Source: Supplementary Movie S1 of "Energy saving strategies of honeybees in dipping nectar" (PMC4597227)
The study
The authors film Italian honeybees (Apis mellifera ligustica) drinking, using a high-speed camera with a microscope. They study the tongue (glossa), which is covered by dense hairs and works within a sucking tube formed by the galeae and labial palpi, and they measure its movement.

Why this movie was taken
It is the basic recording of drinking. A live bee, glued by its thorax to a height adjuster, is lowered so that its mouthparts reach a 35% (wt/wt) sucrose solution in a glass feeder, and is filmed from the side at 1000 frames per second. Single panel, greyscale, no stain or marker; the mouthparts appear dark on a bright background. The file holds 503 frames but only about 41 distinct ones, so images are repeated; the real time between file frames is not stated. A grey banner crosses the lower part, with the overlay "The end" in the last frame. No clock or readable scale value is seen in the two frames checked.

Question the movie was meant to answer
How do the glossa and its hairs move while the bee drinks?

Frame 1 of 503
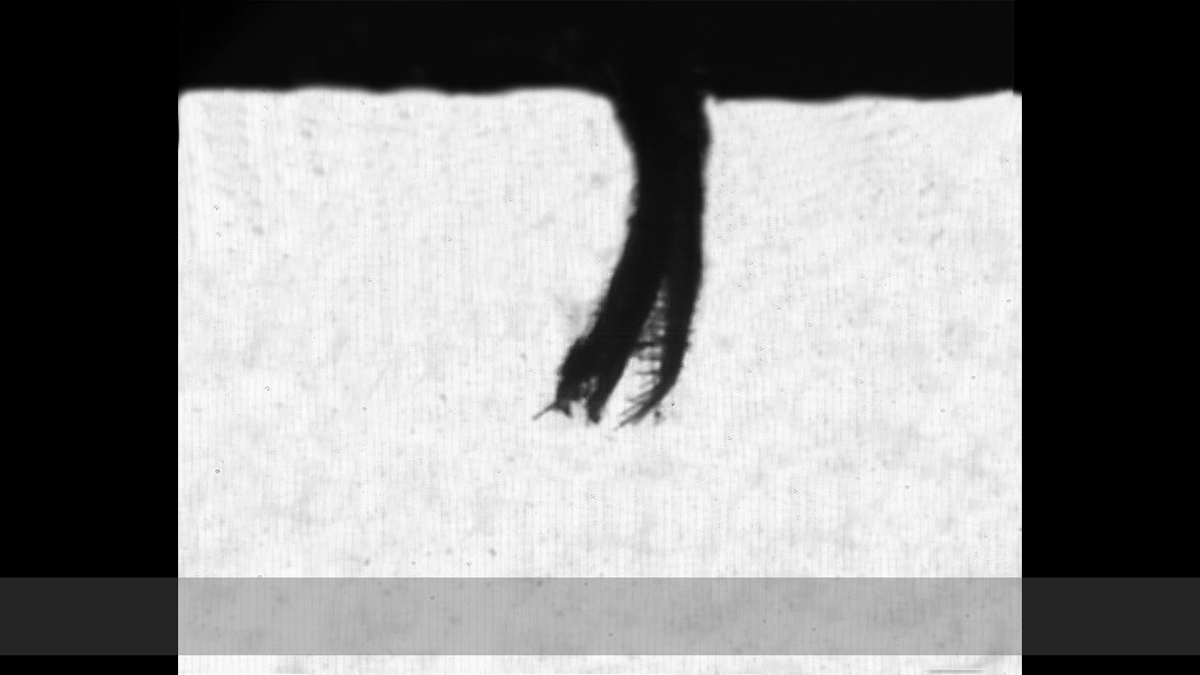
The system is a honeybee's drinking apparatus, which combines a lapping tongue with a suction tube. The paired galeae and labial palpi come together around the glossa, a long flexible tongue whose ringed, hair-bearing cuticle surrounds an elastic rod. From other work, muscles at the base of the proboscis drive the glossa out and back several times a second. Its hairs can lie flat or stand out, and liquid held among them is drawn back into the tube, where the cibarial pump in the head sucks it toward the gut. The experiment asks how tongue stroke and hair posture are coordinated within a cycle, since erect hairs would enlarge the load carried back but add drag if raised while the tongue pushes outward.

Here the proboscis reaches down into the sucrose, and the glossa is probably retracted, because no long hairy tongue projects beyond the surrounding blades. The blades lie together toward the head but separate at their tips, leaving an opening through which the glossa could pass. Fine bristles along the inner edge of one blade probably belong to a galea or palp, not to the tongue. In silhouette the overlapping parts merge, so a glossa tip hidden among them cannot be excluded, and one still frame cannot show whether the bee is already lapping.

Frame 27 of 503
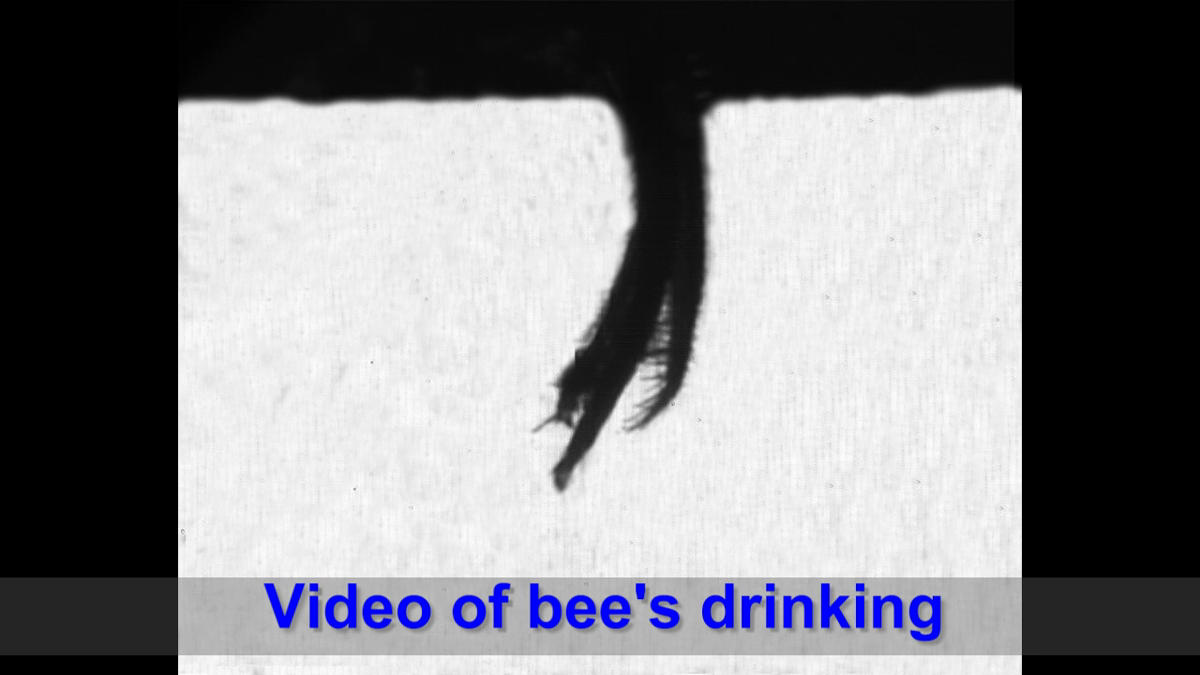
The bee has pushed its glossa out of the sucking tube into the sucrose. A slim rod now extends beyond the tips of the galeae and palps, which have hardly moved, so the tongue has slid relative to its sheath rather than the whole proboscis being lowered. It ends in a small blunt lobe, probably the flabellum, the spoon-like tip of the glossa. The exposed shaft is narrow and smooth-edged, so its hairs appear to lie flat. That would keep drag low on an outward stroke, though a single extended posture cannot show whether the glossa is still advancing.

This supports the earlier reading of a retracted glossa, whose tip may have been the middle prong between the blades. The mouthparts were unchanged until just before this frame, but that is one image repeated, not a pause by the bee, so stroke speed cannot be judged.

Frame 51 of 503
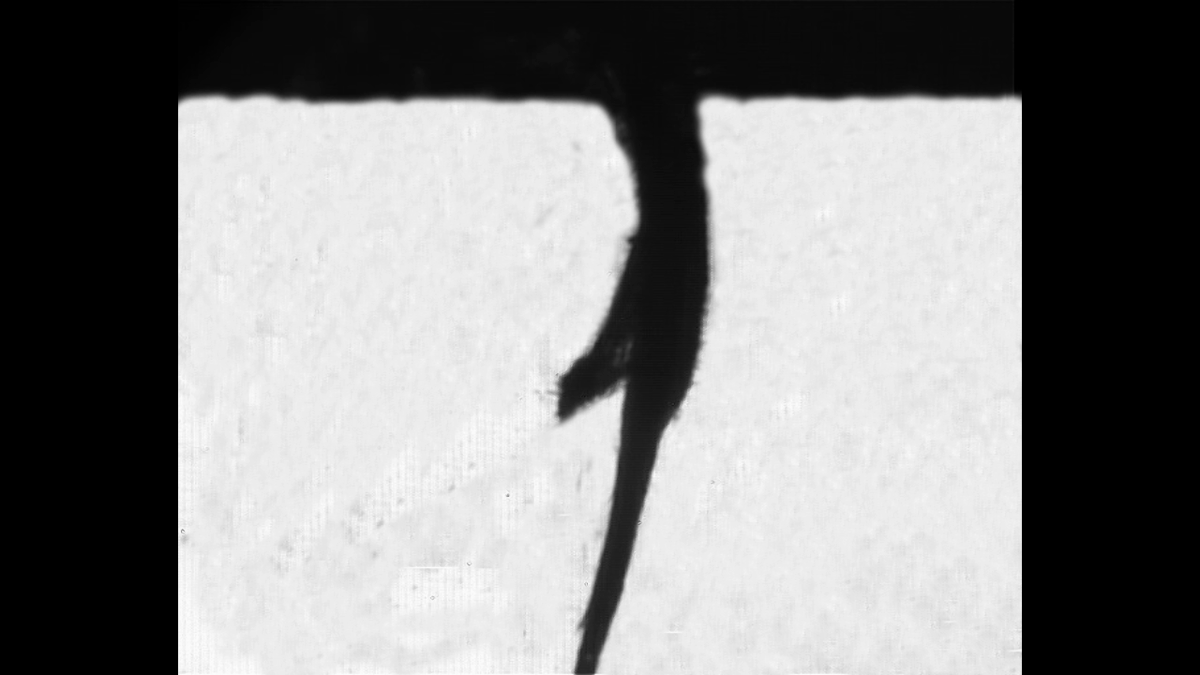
The bee has driven its glossa much farther into the sucrose, so a far longer stretch of tongue is now exposed for loading. The shaft reaches beyond the field of view, hiding its tip, while the galeae and palps keep almost the same reach. Protraction has therefore continued, most likely by muscles at the proboscis base pushing the elastic rod outward.

The exposed shaft is slender, tapers away from the sheath and is still nearly smooth-edged, apart from a small projection low on one side that could be a few lifted hairs. Most hairs thus still lie flat at this long extension, which strengthens the idea of a low-drag outward stroke, with erection, if it comes, happening later. The glossa has also swung away from one blade, which now stands clear of it and can be called the free blade. It overlaps the bristled blade on the other side, so those bristles are probably masked rather than folded. Repeated images followed by one jump leave the stroke's speed, and whether it has reached its end, unknown.

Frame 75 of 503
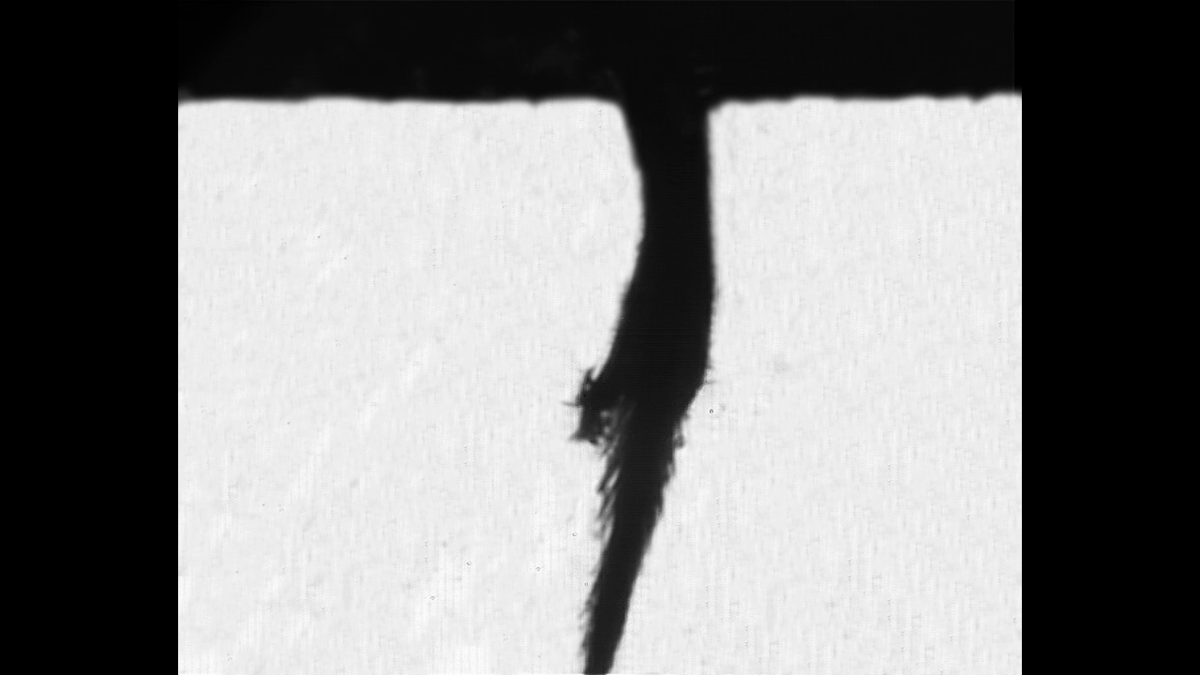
The bee has begun to raise its glossal hairs while the tongue is far out in the sucrose, turning a slim probe into a brush that can hold more liquid. Along the stretch just beyond the sheath, separate hairs now stand off the shaft, their tips slanting toward the tongue tip, with shorter tufts farther out. Erection is thus partial and uneven. This supports the idea that hairs lift late in the outward stroke, and makes lifted hairs likelier for the earlier projection.

In other honeybee work, hair erection closely follows the lengthening of the tongue's segments (PMC8465255); that probably happens here, but segments are not resolved. Outward motion alone could also splay tip-pointing hairs, or a hairier stretch may have slid out. The free blade, not the bristled one, has come in toward the shaft, narrowing the gap. With the tongue tip still out of view, the start of retraction cannot be judged.

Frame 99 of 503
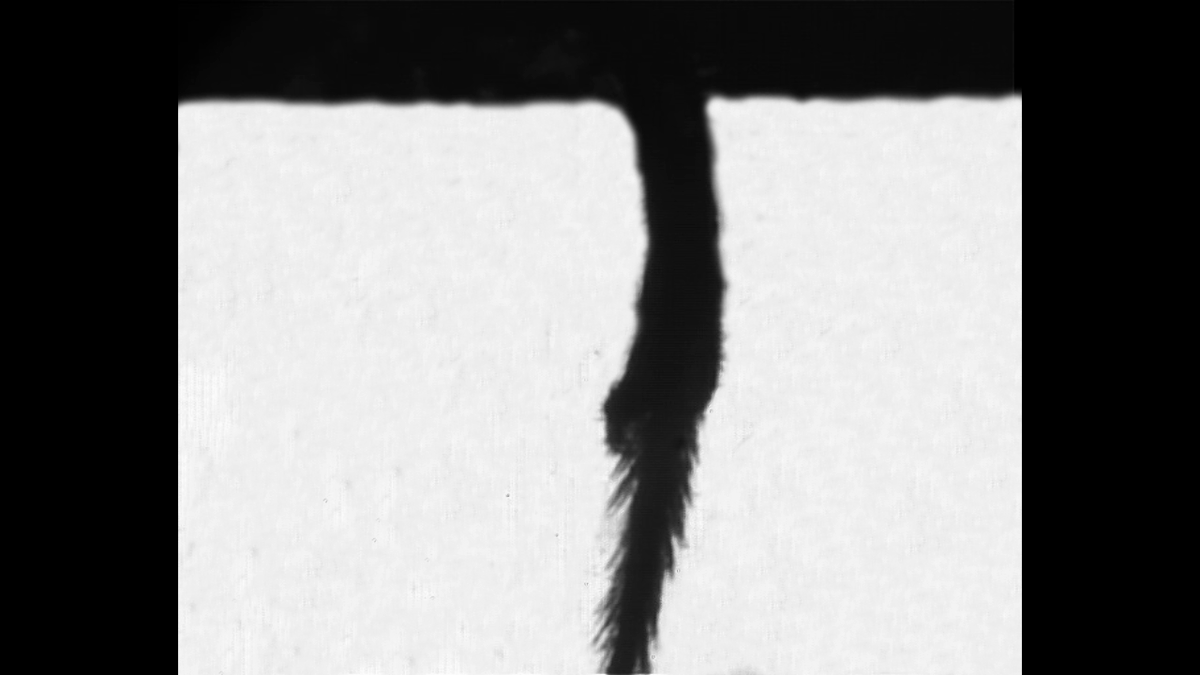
The bee has carried hair erection along the whole visible glossa, so more of the tongue is now a brush able to trap sucrose between its hairs. Hairs stand off both flanks, where one edge was nearly smooth before, and the far stretch that bore only short tufts now bristles too. They still slant toward the tongue tip, so they are lifted at an angle rather than fully upright. This broader spread makes a coordinated change in the tongue, probably stretching of its segments, more likely than a local hairy patch sliding out, though outward motion could still be splaying the hairs.

The free blade has closed further against the shaft, drawing the tube mouth snugly around the loaded tongue, perhaps readying it for suction. With the tip out of view and no tuft reliably matched since the last image, the stroke's direction remains unknown. Retraction would be a useful test: liquid flowing past tip-pointing hairs should then press them flat, so hairs that stayed raised would imply active support.

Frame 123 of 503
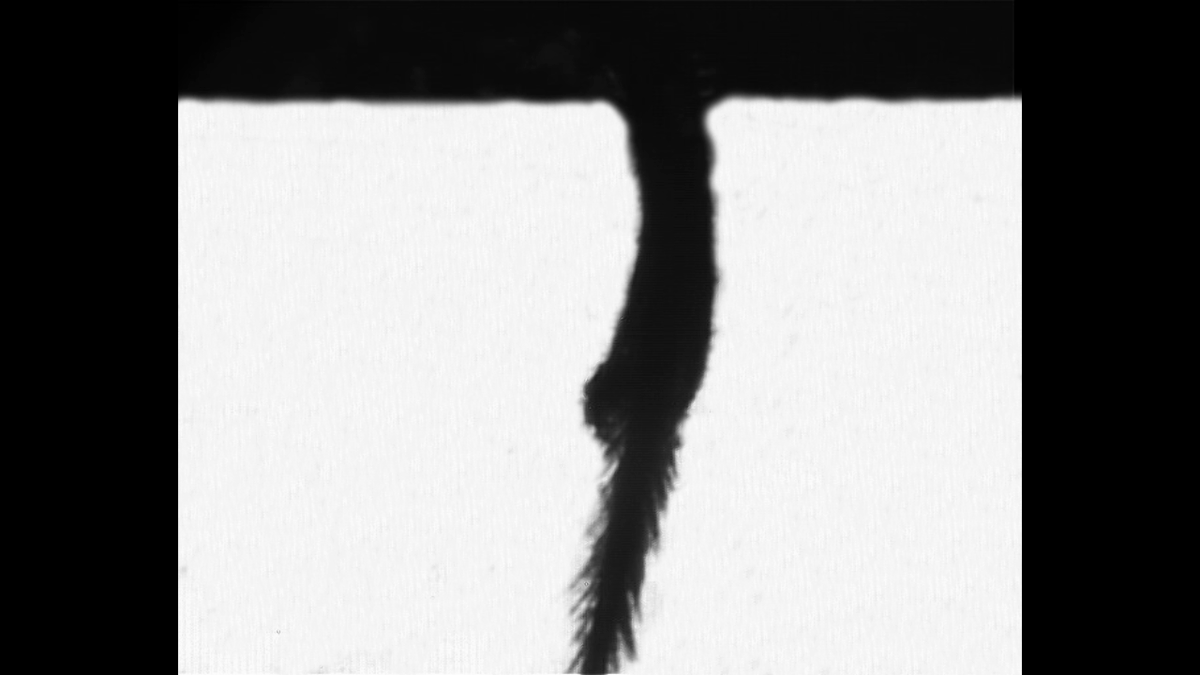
The bee has probably begun to draw its glossa in, with the hairs raised. Tufts on both flanks have risen together two to three times as far as the tips of the galeae and palps, so the tongue has slid inward relative to its sheath as well as being lifted with it. The turn of the stroke therefore lies close to the previous interval, with the tongue still far out. The tip is hidden, but the agreement of many tufts makes a hold or a continuing outward stroke less likely.

The brush is not collapsing as it turns. Along the same stretches of tongue it is slightly wider than before, mainly through hairs beyond the free blade. Inward motion should press such tip-pointing hairs down, so this is a first sign of support from within the tongue, probably stretched segments, though twisting could also change the outline.

Just outside the sheath, the hairs beside the free blade look shorter and more tightly packed, perhaps pressed by the blade or starting to enter the tube. The sheath and glossa have also bent together toward that blade, probably through small movements at the proboscis base or head.

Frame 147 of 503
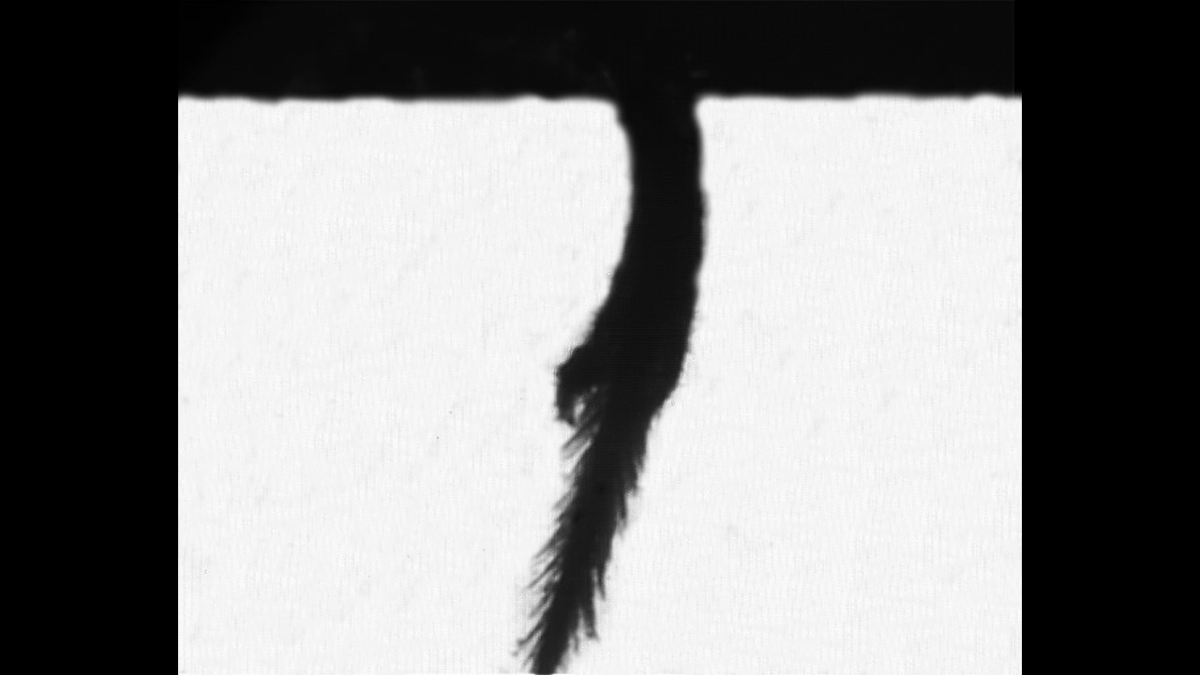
The bee keeps most of its glossa out with the hairs raised, and the brush has opened more fully beside the free blade. The blade's tip has come away from the shaft, leaving a small gap, and just beyond it long, separate hairs slant outward where they looked short and packed before. Those hairs were therefore probably masked or pressed by the blade rather than being drawn into the tube. The snug closure around the loaded tongue was also temporary, so it need not mark the start of suction.

The whole proboscis has swung further toward the free blade, with the sheath tips slightly higher, probably through small movements at its base. Matched tufts have risen a little more than the sheath, so the inward slide is probably continuing slowly, although the swing itself makes the difference uncertain. Hairs stand out more on the side leading this swing than on the opposite flank. Sideways drag should press leading hairs down, so this hints at active support, although tongue twisting could also change their outline.

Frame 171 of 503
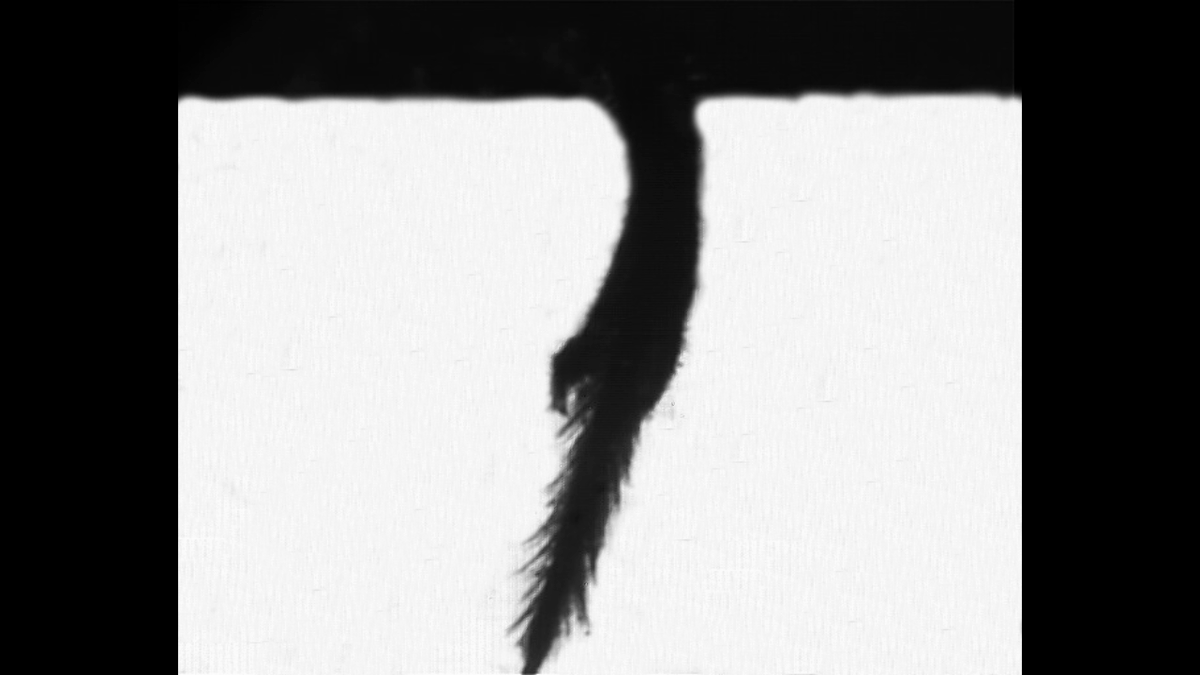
The bee keeps its glossal hairs raised while the whole immersed proboscis lifts slightly and bends further toward the free blade, so the brush survives a small change in posture. Hair tufts on both flanks can be matched between images and keep their slant and rough spacing.

The tufts have risen slightly more than the sheath, and the nearest hairs sit closer to the blade's tip. Most of the movement is therefore shared, probably through the proboscis base or head, with a small inward slide of the glossa on top. That fits the slow retraction already suspected, which would draw sucrose trapped between the hairs toward the tube. The difference is small enough that bending or blade movement could contribute, and the tongue tip remains hidden. The hairs stay raised against the liquid's drag, which favours active support, but a displacement this slight is a weak test.

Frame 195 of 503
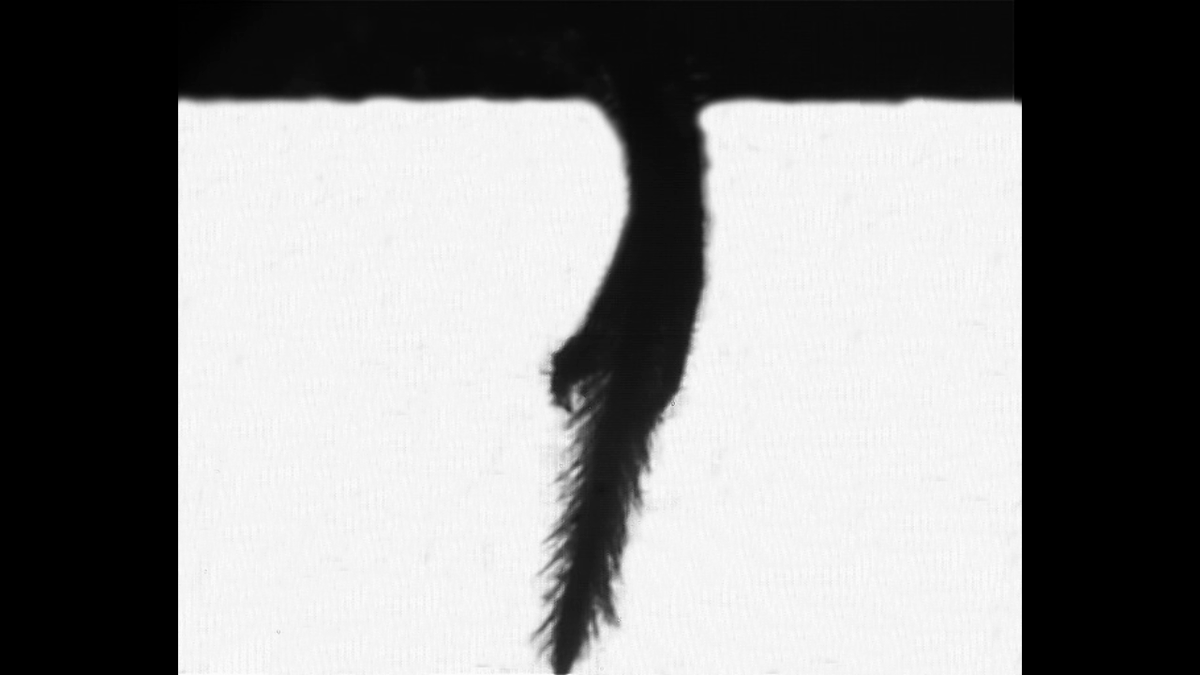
The bee has swung its extended glossa back, away from the free blade, while the hairs on both flanks stay raised. The sheath and the free blade's tip have barely shifted, so this time the tongue has mostly pivoted within the tube mouth instead of the whole proboscis bending together. Slight turning of the elastic rod or its base is a likely cause, though flow in the sucrose could also deflect the shaft.

The reversal helps test what holds the hairs up. Tufts near the sheath on the flank now leading the swing stand out more distinctly, and those on the trailing flank keep their slant. Sideways drag alone therefore does not explain the brush, which fits active support, although twisting could still alter its outline.

The hair tufts lie at nearly the same depth as before, so the slow inward slide has paused or become too small to separate from the swing. Most of the loaded brush is still outside the tube.

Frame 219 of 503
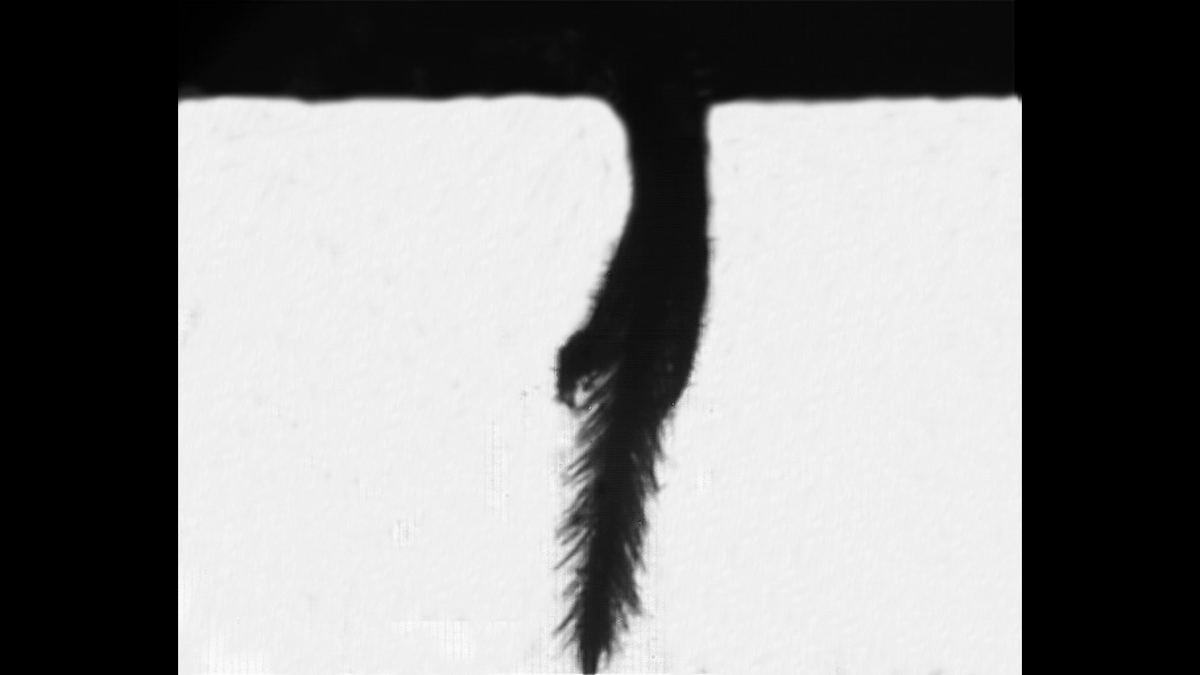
The bee opens its brush wider while the glossa pivots further from the free blade. The same stretches of tongue now carry a brush several per cent to a sixth wider than in the previous interval, hairs stay slanted on both flanks, and those beside the free blade stand clearly apart across a wider gap. Erection was therefore not complete when the hairs first rose along the shaft, although some of the extra width could come from the tongue twisting. The tube mouth is still open on that side, so the bee has not yet closed its sheath around the tongue for withdrawal.

Matched tufts, most clearly on the flank away from the blade, have risen slightly more than the sheath tips. A swing toward vertical should lower them rather than lift them, so this favours a resumed slow retraction, although twisting or mismatched tufts could mimic it. If so, the hairs are spreading against a drag that tends to flatten them, which points to support from stretched tongue segments. The tongue tip is still hidden, so how much tongue remains outside cannot be read directly.

